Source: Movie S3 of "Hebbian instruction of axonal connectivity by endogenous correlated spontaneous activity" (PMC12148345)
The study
The authors image the superior colliculus (SC) of awake, head-fixed neonatal mice through a cranial window. They record spontaneous retinal activity (retinal waves) carried by retinal ganglion cell axons, and track branches of single axons over hours, to test how activity relates to branch changes.

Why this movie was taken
It is a check on the imaging method, since activity was otherwise recorded in only one plane of a thicker stack. In vivo two-photon calcium imaging at postnatal day 8. Three panels, left to right, show planes labelled 20, 70 and 120 µm deep, in 50 µm steps. Green is GCaMP6s ΔF/F (brighter when calcium rises); the colour scales differ: 0-3, 0-1.7 and 0-1.2. The compass gives R rostral, C caudal, L lateral, M medial. Recorded at 3.72 Hz per plane, played at 10x; many file frames are repeats. No treatment is mentioned; the exact genotype and labelling for this movie are not given in the text available. No scale bar or clock is visible in the frames seen.

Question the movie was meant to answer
How does spontaneous activity at the three depths compare in space and time?

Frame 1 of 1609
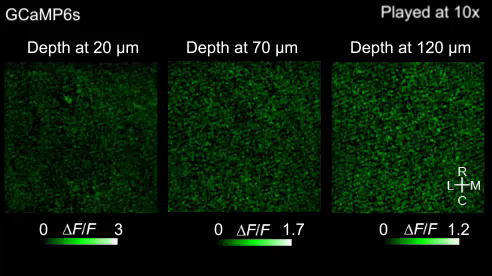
The superior colliculus is between waves here. GCaMP6s reports only low, patchy calcium at 20 µm and fine speckle at 70 and 120 µm, with no coherent active domain at any depth. One small spot in the rostro-lateral part of the shallow plane stands out, perhaps a few active axon branches or boutons, but a single frame cannot separate that from noise. The grainier deep planes need not be more active, since their narrower ΔF/F scales and weaker signal amplify noise.

Retinal ganglion cell axons run into the colliculus from its rostral side and arborize in the superficial layers, where they synapse on collicular neurons. Their order preserves the retina: temporal to nasal retina maps rostral to caudal, and ventral to dorsal maps medial to lateral. At P8 the eyelids are still closed, and in other work starburst amacrine cells drive waves at this age through acetylcholine. A wave crossing the retina fires neighbouring ganglion cells together, so calcium should sweep across the map. The labelled compartment is not specified, but is probably these axons.

The test is whether activity occupies the same map position at the same time at all three depths. If arbors from one retinal locus stack vertically, one plane can stand for the column.

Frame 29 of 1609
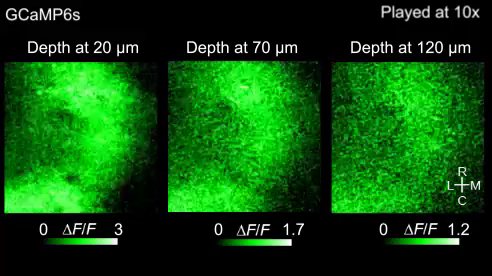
A wave has now entered the colliculus, consistent with ganglion cells firing in succession across the retina. Calcium rises first at the rostro-lateral border, then the front expands medially and caudally. Lateral territory dims behind it, leaving an active arc with a second strong domain caudo-laterally, probably another part of the same wave. By the retinotopic map, medial spread means activity moving from dorsal toward ventral retina. Trailing cells have probably stopped firing and become refractory, with GCaMP6s's slow decay broadening the active band.

The front, the dimmed zone and both domains match at all three depths, with no obvious lag, supporting vertical alignment of same-locus inputs. Deeper responses have lower ΔF/F, given the narrower scales; weaker labelling, light loss or real differences could explain this. Out-of-focus shallow fluorescence could add to the match, and lags under about 0.27 s would be missed. The early rostro-lateral spot vanished before the wave, so it was not its origin.

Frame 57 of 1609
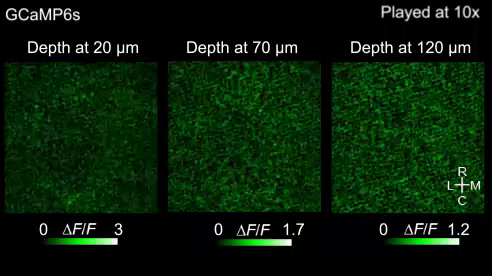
The wave finishes crossing this part of the map, and the colliculus returns to rest. The active arc moves on to the medial border while lateral territory falls quiet behind it. The caudo-lateral domain shifts medially and joins the arc, supporting the idea that both belonged to one wave. The medial band then fades largely in place, with caudo-medial calcium lasting longest. Ganglion cells serving this territory have probably stopped firing, leaving GCaMP6s to decay. The wave may have died out or continued beyond the field.

The trailing edge and final fading match across depths, extending the earlier agreement from the wave's advance to its end, with no separate late activity deeper down. Out-of-focus light remains a caveat.

No second wave follows yet. In other work, slow afterhyperpolarization in starburst cells helps space waves apart. A faint caudal cluster in the shallow plane could be a few active axons or noise.

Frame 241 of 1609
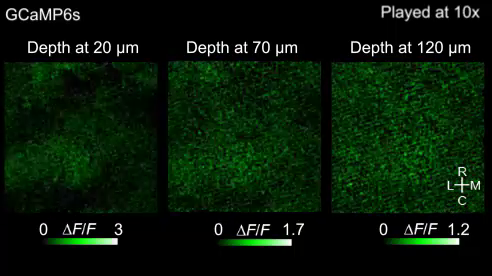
The colliculus carries no retinal wave in this interval, but small sites stay active and the pup probably moves several times. Early on, a small oblique spot in the rostral half at 20 µm brightens for a while, close to where one stood out before the first wave, with no clear match deeper. Its return makes a few active axon branches or boutons likelier than noise. The faint caudal cluster fades. Later, sparse sites flicker along the rostral border and a weak rostro-medial rise builds, clearest at 20 µm and faint at 70 and 120 µm. It does not spread, so it is probably a small group of axons serving temporal retina, or the edge of activity beyond the field.

A different pattern flashes up twice in mid-interval and again now. GCaMP6s signal rises in a broad caudo-lateral to central domain, with a rostro-lateral patch, while rostro-medial and caudal territory falls below its resting level. Both earlier flashes came and went almost at once in nearly the same shape, with no front crossing the map. Movement of the awake pup, shifting brighter and dimmer tissue into each plane, explains this better than a wave, because rising calcium alone does not explain the dimming. The pattern repeats at 70 µm and more weakly at 120 µm, so a match across depths is not by itself evidence for aligned inputs.

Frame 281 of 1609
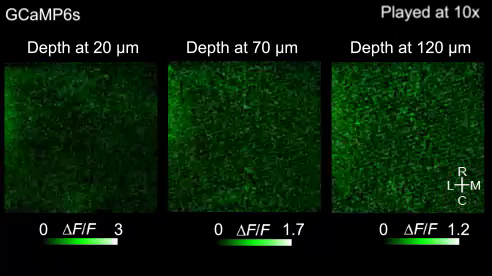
The colliculus first returns to rest, then a new wave appears to enter from its lateral side. The patchy pattern at the start of the interval disappears almost at once: raised domains fall and dimmed territory recovers, with no front travelling across the map. That again favours movement of the pup over neural activity. The same pattern flashes up once more late in the interval, just as the lateral border begins to brighten. It too vanishes at once while the lateral rise persists, so the two are probably separate events that happen to overlap.

During the lull, the small rostral to rostro-medial area stays weakly active at 20 µm, faintly matched at 70 µm and lost in noise at 120 µm. It persists without spreading, so it is probably a few axons serving temporal retina, or the edge of activity beyond the field.

Now GCaMP6s reports calcium rising in a band along the lateral border, strongest rostrally, at all three depths. Ganglion cells in dorsal retina are probably starting to fire together. The depth match again supports aligned inputs, though out-of-focus light could contribute. Medial spread would confirm a wave.

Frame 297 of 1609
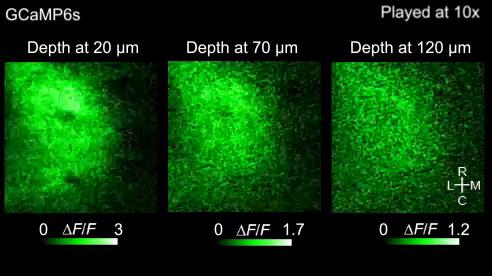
A second retinal wave is now confirmed: the lateral calcium rise spreads medially as a continuous front, unlike the near-instant pattern I attributed to movement. GCaMP6s activity builds rostro-laterally, fills the lateral half and then passes the middle of the field, with some caudal spread. The lateral border is already dimming, while medial territory has not yet been recruited. By the map, ganglion cells are probably firing in sequence from dorsal toward ventral retina. The direction resembles the first wave, but this front has no separate caudo-lateral domain, so the two waves probably recruited different sets of cells.

The front and dimming edge keep similar positions at all three depths, again fitting vertically aligned inputs, with the same out-of-focus caveat. At 20 µm, small dark gaps stay fixed as the wave passes. They are probably vessels or other structures lacking labelled axons. The rostral one is only hinted at in the 70 µm plane and lost in noise at 120 µm.

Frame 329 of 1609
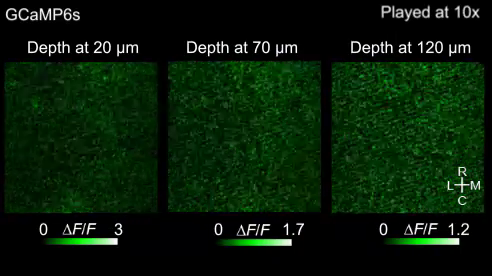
The second wave crosses into medial colliculus and ends, and the map returns to rest. GCaMP6s signal peaks in rostro-central territory, then narrows to a curved band in the medial half as lateral axons fall quiet. Ganglion cells further toward ventral retina are probably joining while those recruited earlier stop firing. The band then fades largely in place, as the first wave did, which fits the end of spiking followed by slow GCaMP6s decay. The medial corners stay weak, so the wave probably stalled near there, although it could have continued beyond the field.

The main band again advances and fades together at all three depths. The match is less complete caudally: the caudal limb is strong at 20 µm, weaker at 70 µm and faint but still detectable at 120 µm, whereas its late patch lasts longest at 20 µm and soon sinks into noise deeper down. Sparser labelling or weaker signal at depth could explain this, though a few arbors confined to the shallow layer could contribute. No new wave follows; the speckle remaining at depth is probably noise.

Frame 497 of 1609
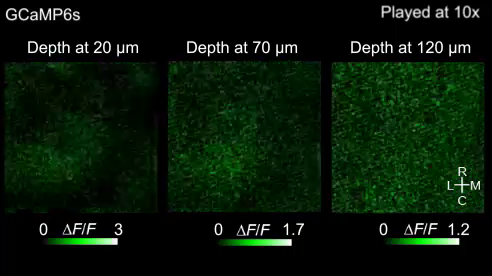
The colliculus carries no wave in this interval, and the pup probably moves at least three times. The second wave's last traces, a caudal patch and small rostral spots at 20 µm, soon fade as GCaMP6s signal decays. Soon afterwards the caudo-lateral to central brightening with rostral and caudal dimming flashes up twice, each time gone almost at once. In both flashes the lateral edge of the image also goes blank across about 4 to 7% of the field width, as expected when the tissue shifts sideways and the image is realigned. That is direct support for movement. In the long lull that follows no coherent domain forms at any depth, apart from a small rostral site at 20 µm that flickers, so ganglion cells serving this territory are probably silent between waves.

At the end the same pattern returns at 20 and 70 µm, with rostral, medial and caudal territory at 20 µm below its resting level. Its recurrence in nearly the same shape strengthens the movement reading, because the same displacement would bring the same brighter and dimmer structures into the plane. Falling calcium is a poor explanation for the dimming, since these axons were already at rest. The 120 µm plane shows almost none of it, and the match should not count as evidence for aligned inputs.

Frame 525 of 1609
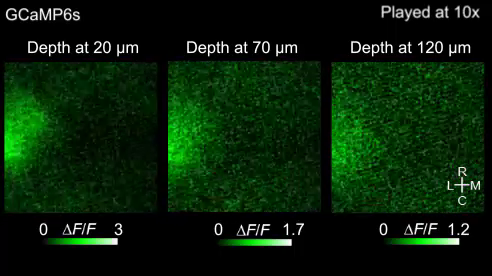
A third retinal wave enters from the lateral side. The uneven bright and dim pattern vanished first, all at once and without spreading, which favours pup movement over a weak burst. After a brief rest, GCaMP6s calcium rises in a compact domain at the lateral border, about a quarter of the way back from the rostral edge. Its peak first slides caudally along that border to about mid-map, with the rostral edge dimming behind it, and only then does the domain begin to expand medially. By the map, ganglion cells in dorsal retina are probably firing in sequence from temporal toward nasal positions, then starting to recruit more ventral neighbours as those that fired first fall silent. The wave probably began beyond the field, and its narrower entry suggests a different set of cells from the second wave.

The domain appears, grows and slides caudally together at all three depths, though its edge is blurred by noise at 120 µm. This again fits vertically aligned inputs, with the same out-of-focus caveat. A faint rostral spot at 20 µm precedes the front but stays separate, so it probably reflects a few axons rather than the wave's origin.

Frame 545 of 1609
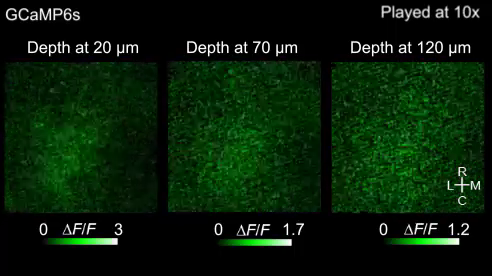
The third wave advances only to the middle of the map, then ends. GCaMP6s activity moves medially from the lateral border at about mid rostro-caudal level, with a weaker limb trailing caudally along the border. After its caudal slide the wave is therefore now recruiting axons that serve more ventral retina. The lateral border then falls quiet, and a central domain fades mostly in place, slightly caudal of the middle. Medial territory stays low, so the wave probably stalled inside the field, perhaps against ganglion cells still refractory from earlier waves.

Midway, the active pattern jumps rostro-medially at all depths, the caudal margin darkens at 20 µm, and the pattern soon lies further caudal. Such a brief reversal probably reflects pup movement superimposed on the wave, so that displacement should not be read as propagation, nor as activity in rostral axons.

Before and after the jump, the domain advances and fades together across depths, again fitting aligned inputs. At 120 µm its final residue is hard to separate from noise.

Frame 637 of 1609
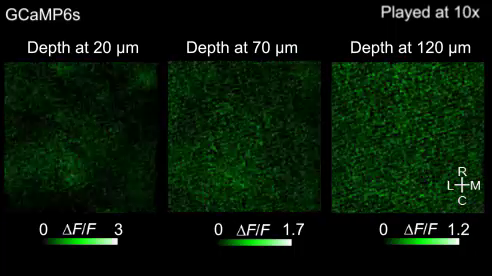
The third wave's calcium clears and the colliculus goes back to rest, with probable pup movement at both ends of the interval. Early on, while residue may still be fading, a caudo-lateral to central domain and a rostro-lateral patch brighten at 20 µm as the rostro-medial and caudal tissue darkens. The lateral edge of the image goes blank at the same moment, which fits a sideways shift of the tissue. That pattern is soon gone without spreading, and GCaMP6s then stays low and uniform at all depths, so ganglion cells serving this territory are probably silent between waves.

A version of similar strength now returns, with an added rostro-medial corner patch. Repeated brightening and darkening in similar places fits tissue shifting through the focal plane better than a wave recruiting axons, though this last frame cannot exclude a small burst. In other work, developing mammals twitch often during active sleep [PMC6281370], and waking movements are equally possible here. The pattern is partly matched at 70 µm and unclear at 120 µm, so it says little about input alignment.

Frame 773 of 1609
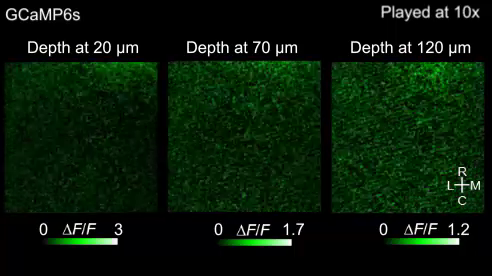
The colliculus stays at rest for most of this interval, and at its end a new wave probably starts to enter, this time from the rostro-medial side. A weak burst is unlikely at the start, because the patches vanish without spreading. The same caudo-lateral brightening with medial dimming returns near mid-interval, first as one flash and then as a run of several in quick succession, so the pup probably moves repeatedly. Between and after these flashes, the oblique spot in the rostral half at 20 µm brightens again, close to where it stood out after the first wave. It is absent from the deeper planes, which fits a few axon branches or boutons active in the shallow plane alone.

Now calcium rises along the rostro-medial border at all three depths, without the widespread darkening of the movement pattern. By the map, ganglion cells in ventro-temporal retina are probably starting to fire together, whereas the earlier waves entered from dorsal retina's lateral territory. A different entry side would fit waves starting at varied retinal sites, as other work reports. Only caudal or lateral spread would confirm a wave.

The shared onset again fits aligned inputs, with the out-of-focus caveat. The 120 µm patch seems centred slightly more laterally, but noise blurs its edge.

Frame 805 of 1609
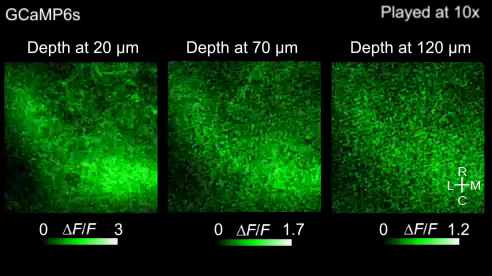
A fourth retinal wave is now confirmed, sweeping mainly from rostral to caudal colliculus. GCaMP6s calcium surges at the rostro-medial border, nearing the top of the scale at 20 and 70 µm, then expands caudally and laterally as a continuous front. By the map, ganglion cells are probably firing in sequence from temporal toward nasal retina, with some spread toward dorsal retina. Rostral axons then fall quiet, leaving one oblique band that is strongest caudo-medially and continues as a weaker limb toward the lateral border. Tissue directly lateral to the bright front dips below rest, first rostrally and then slightly in the caudo-lateral corner, whereas tissue ahead of it caudally barely does. A dip confined to that axis is more likely an effect of detection alongside bright signal than silenced axons.

The front and its trailing dimming match across depths, again fitting aligned inputs. The lateral offset I suspected at 120 µm does not persist and was probably noise, although that plane's late domain is diffuse. The rostro-medial gap is clear at 20 and 70 µm, perhaps a vessel spanning both, though out-of-focus signal could copy it.

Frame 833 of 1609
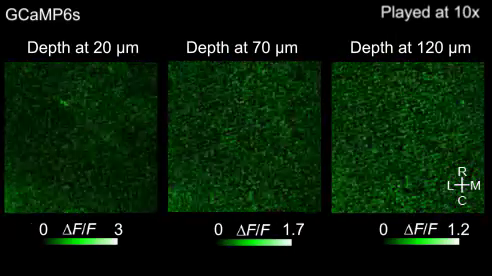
The fourth wave completes its sweep into caudal and caudo-lateral colliculus, then ends. The strong caudo-medial part moves caudally and laterally, and with the lateral limb it forms a band along the caudal side. By the map, ganglion cells in nasal retina are probably firing next, with activity turning toward dorsal retina. Caudo-lateral axons now respond strongly, which shows that they were available to be recruited and not held silent ahead of the front. GCaMP6s signal lasts longest in the caudo-lateral corner before fading, though the wave may have continued beyond the field.

A sideways jump of the tissue at all depths, with rostral darkening at 20 µm, accompanies the caudo-lateral peak, so some of that shift is probably movement. The path matches well at 20 and 70 µm; at 120 µm it fades into noise, then reappears caudo-laterally. The oblique rostral spot brightens again at 20 µm alone, in its usual place, and is probably a few active axon branches or boutons.

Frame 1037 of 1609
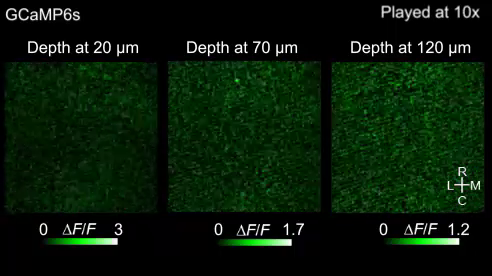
The colliculus returns to rest after the fourth wave, again with probable movement of the pup. The caudo-lateral GCaMP6s residue is soon gone, and the familiar caudo-lateral to central brightening, with rostro-medial and caudal darkening at 20 µm, then flashes up. A second flash follows, turning patchier before it vanishes without spreading. The pattern is weaker at 70 µm and faint at 120 µm, so it still looks like displaced tissue rather than a wave.

From then on no coherent domain forms at any depth, and ganglion cells serving this territory are probably between waves, but small sites stay active. The oblique rostral spot at 20 µm shines early in the interval, fades, returns after the movement and fades again. At 70 µm a sharp rostral spot appears that was hardly ever present before the fourth wave, and it now comes and goes for much of the interval. Later, rostral to rostro-medial spots recur at 20 µm. These sites sit at different map positions, so each is probably a few axon branches or boutons active within its own plane. The deeper spot shows that the 70 µm plane can carry its own local signal, but this does not exclude out-of-focus light during broad waves.

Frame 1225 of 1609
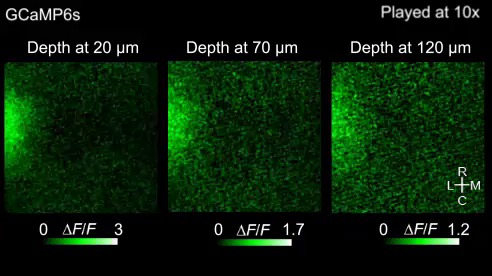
The colliculus carries no wave for nearly all of this interval, then a fifth wave probably begins to enter from its lateral side. Early on, the caudo-lateral brightening with rostral and caudal dimming flashes up at 20 and 70 µm in two short groups, each gone without spreading. The lateral edge of the image goes blank in the first, again as expected if the pup moved and the tissue shifted sideways. Afterwards GCaMP6s stays low at all depths, so ganglion cells serving this territory are probably silent.

The rostral spot at 70 µm fades around these movements, then returns in the same place and persists, which makes noise unlikely and favours a few repeatedly active branches or boutons. A small patch brightens late in the lull at 20 µm. It lies slightly medial to the deep spot, where the shallow plane showed a rostral site earlier, so it is probably a separate source.

Now calcium rises in a compact domain at the lateral border, slightly rostral of the middle, much like the third wave's entry. Ganglion cells in a similar part of dorsal retina are probably firing together. The domain occupies the same place at all three depths, again fitting aligned inputs, with the out-of-focus caveat. Medial or caudal spread would confirm a wave.

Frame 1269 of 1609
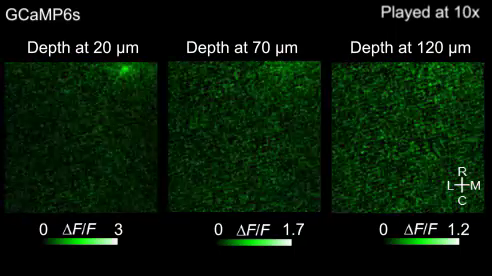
A fifth wave is confirmed: it spreads from the lateral border, then divides and ends. GCaMP6s activity fills lateral colliculus, then concentrates into a strong rostro-lateral domain and a weaker caudal limb. The limb becomes an isolated caudal patch, just medial of the middle, and fades, so the branch serving more nasal retina probably dies out. The rostral branch moves medially, thins to a strip along the rostral border, then brightens again in the rostro-medial corner. By the map, activity in temporal retina is probably passing from dorsal toward ventral, perhaps leaving the field briefly and re-entering.

The rostral branch matches in position and timing at all three depths, again fitting aligned inputs, with the out-of-focus caveat. The caudal patch is clear at 20 µm, weaker at 70 µm and barely separable from noise at 120 µm.

A small rostro-medial spot outlasts the rest of the wave, brightest at 20 µm and weak at 70 µm. It sits where the rostral branch had its last and brightest focus, slightly medial to the spots that recurred during earlier lulls. It is therefore probably the wave's slowest-fading remnant, in the axons that responded most strongly, rather than separate local activity.

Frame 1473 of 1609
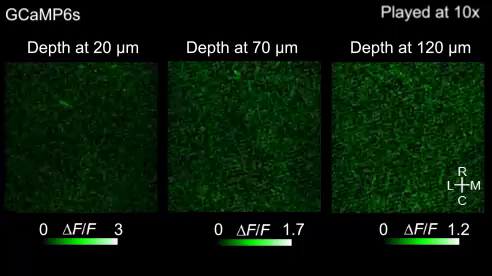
The colliculus settles back to rest after the fifth wave, and no new wave enters. The rostro-medial spot at 20 µm fades early, and broad GCaMP6s signal then stays low at all depths, so ganglion cells serving this territory are probably silent. Near mid-interval, the familiar caudo-lateral brightening and rostro-medial darkening flashes up three times at 20 µm, more weakly deeper, and each time is gone without spreading. Weaker shifts also darken the rostral border before these flashes and once after. The pup probably moved repeatedly.

Around these movements a short, oblique streak lights up at 20 µm, in the rostral half just lateral of the middle, and it persists on and off to the end of the interval with no clear match deeper. It lies where the oblique spot has recurred since early in the recording. It disappears during the movement flashes and comes back after them, so displaced tissue is a poor explanation. Its shape and steady place suggest a stretch of one axon branch or a few boutons that is active outside waves. The rostral spot at 70 µm also recurs in its usual place for most of this interval, supporting sparse, plane-specific signals between waves, whereas the waves themselves engage all three depths.

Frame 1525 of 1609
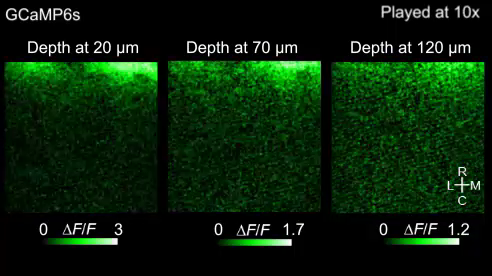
The colliculus rests for most of this interval, then a sixth wave probably begins to enter from its rostral side. The oblique streak at 20 µm fades, returns weakly in about the same place and is lost again. No movement pattern accompanies its return, which again favours a few active axon branches or boutons. The rostral spot at 70 µm also recurs before fading.

A faint rostro-medial rise then gives way abruptly to strong GCaMP6s signal along the rostral border, nearing the top of the scale medially at 20 and 70 µm. Ganglion cells in temporal retina, especially its ventral part, are probably firing together, much as in the fourth wave. A separate rostro-lateral patch at 20 µm, weaker deeper, suggests that more dorsal cells also take part, perhaps as another part of a front lying beyond the field.

The rostro-medial domain matches across depths, though diffusely at 120 µm, again fitting aligned inputs with the out-of-focus caveat. Caudal spread would confirm a wave.

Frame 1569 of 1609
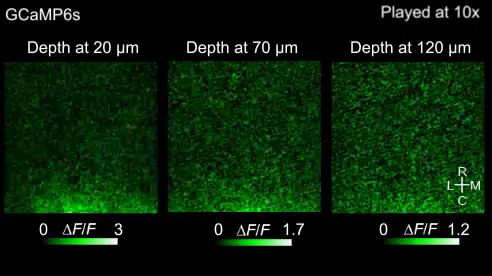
A sixth wave is confirmed, sweeping the whole field from rostral to caudal colliculus. The rostro-lateral patch I treated as secondary becomes the main front, while the rostro-medial domain weakens. GCaMP6s activity moves caudally through lateral territory, then peaks medially near mid-map with a weaker lateral limb, and next forms a caudal band. By the map, ganglion cells are probably recruited from temporal toward nasal retina, with the strongest firing shifting from dorsal to ventral and partly back. Rostral axons fall quiet behind the front, as expected if ganglion cells there have stopped firing. The last calcium fades at the caudal border, where the wave may have left the field.

The shifting peak matches in position and timing at all three depths, strong support for aligned inputs, though out-of-focus light could contribute. Strong caudal activity is diffuse but plain at 120 µm, so the faintness there of the caudal patches in the second and fifth waves more likely reflected weak signal than arbors confined to the shallow layer. No movement jump is evident.

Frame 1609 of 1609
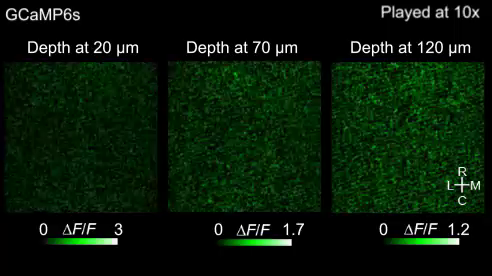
The sixth wave's last calcium clears and the colliculus ends the recording at rest. At 20 µm most of the caudal GCaMP6s signal is lost early. A faint remnant lingers at the caudal border without moving back rostrally, which fits decay after ganglion cells serving this territory stop firing. The deeper planes lose their caudal signal early too, though at 120 µm it soon merges with speckle. No new wave or movement pattern follows.

The rostral spot at 70 µm flickers back in its usual place, with no clear partner at the other depths, again suggesting a few active branches or boutons.

Across the movie, all six waves occupied closely matching map positions at all three depths, with no obvious lag. One plane therefore seems a fair readout of wave timing and path, but not of sparse local activity or response size. Out-of-focus light and noise at 120 µm still limit how strictly independent the planes are.

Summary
Retinal ganglion cell axons carry the retina's spatial order into the colliculus, so cells firing in succession across the retina should raise calcium in succession across the map. GCaMP6s, probably in these axons, reports six waves. Times are file frames because the file's own frame rate is not given. Waves 1 (about frames 10-57), 2 (277-329), 3 (514-550) and 5 (1220-1270) enter from the lateral or rostro-lateral side, fitting a start in dorsal retina. Waves 4 (770-833) and 6 (1520 to about 1590) enter rostrally and sweep caudally, fitting temporal-to-nasal spread. Territory behind each front falls quiet, probably as ganglion cells stop firing and become refractory. Wave 3 slides caudally along the lateral border, then stalls near mid-map, and wave 5 splits into a dying caudal patch and a rostral branch. Between waves the colliculus rests, apart from sparse local sites and brief brightening with dimming that recurs more than 15 times (first near 166, last near 1384) and probably reflects pup movement.

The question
The movie answers clearly at the scale of waves and partly at finer scales. Each wave appears, advances and fades at matching map positions at 20, 70 and 120 µm, with typical lags of at most one file frame (under 0.27 s, one volume) and domain centres offset by about 2-5% of the field. Vertically aligned inputs from the same retinal locus would explain this, so one plane is a fair readout of wave timing and path. Response size falls with depth: in all but the third wave the peak ΔF/F is roughly 2.3-2.6, 1.2-1.6 and 0.75-1.0. Weak caudal patches are faint or lost at 120 µm (319, 1246). Sparse local sites do not match across depths. Out-of-focus light could inflate the agreement, the movement pattern also repeats across depths, and lags under about 0.27 s are not resolved.

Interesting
1. Waves 3 and 5 enter at a similar lateral site but take different paths. Recent firing may leave refractory territory that steers or stops a wave; in other work starburst cells hyperpolarize for 15-30 s after a burst [PMC9938278]. Confidence is moderate in the paths and low in the cause. Wider-field imaging could test whether stopping points follow time since each locus last fired.

2. Two small sites are active outside waves. An oblique rostral streak at 20 µm recurs in one place (70-94, 673-745, 826-925, 1348-1489), and a rostral spot at 70 µm is rare before wave 4 but present about half the time after it. A few axon branches or boutons may fire outside waves. Confidence is fairly high that the sites are real, because each returns in place and stays in its own plane, and low about their source. Fast volume imaging of sparsely labelled axons, with retinal activity silenced, could test it.

3. Caudo-lateral brightening with medial dimming recurs in nearly the same shape and vanishes without spreading. In several flashes (340, 376, 559, 1054) the lateral edge of the image also goes blank, as when displaced tissue is realigned. It probably reflects movement, perhaps twitches, but movement-linked neural activity could contribute. Confidence in movement is high, though no behaviour is shown. A calcium-insensitive marker and simultaneous body video would separate them.

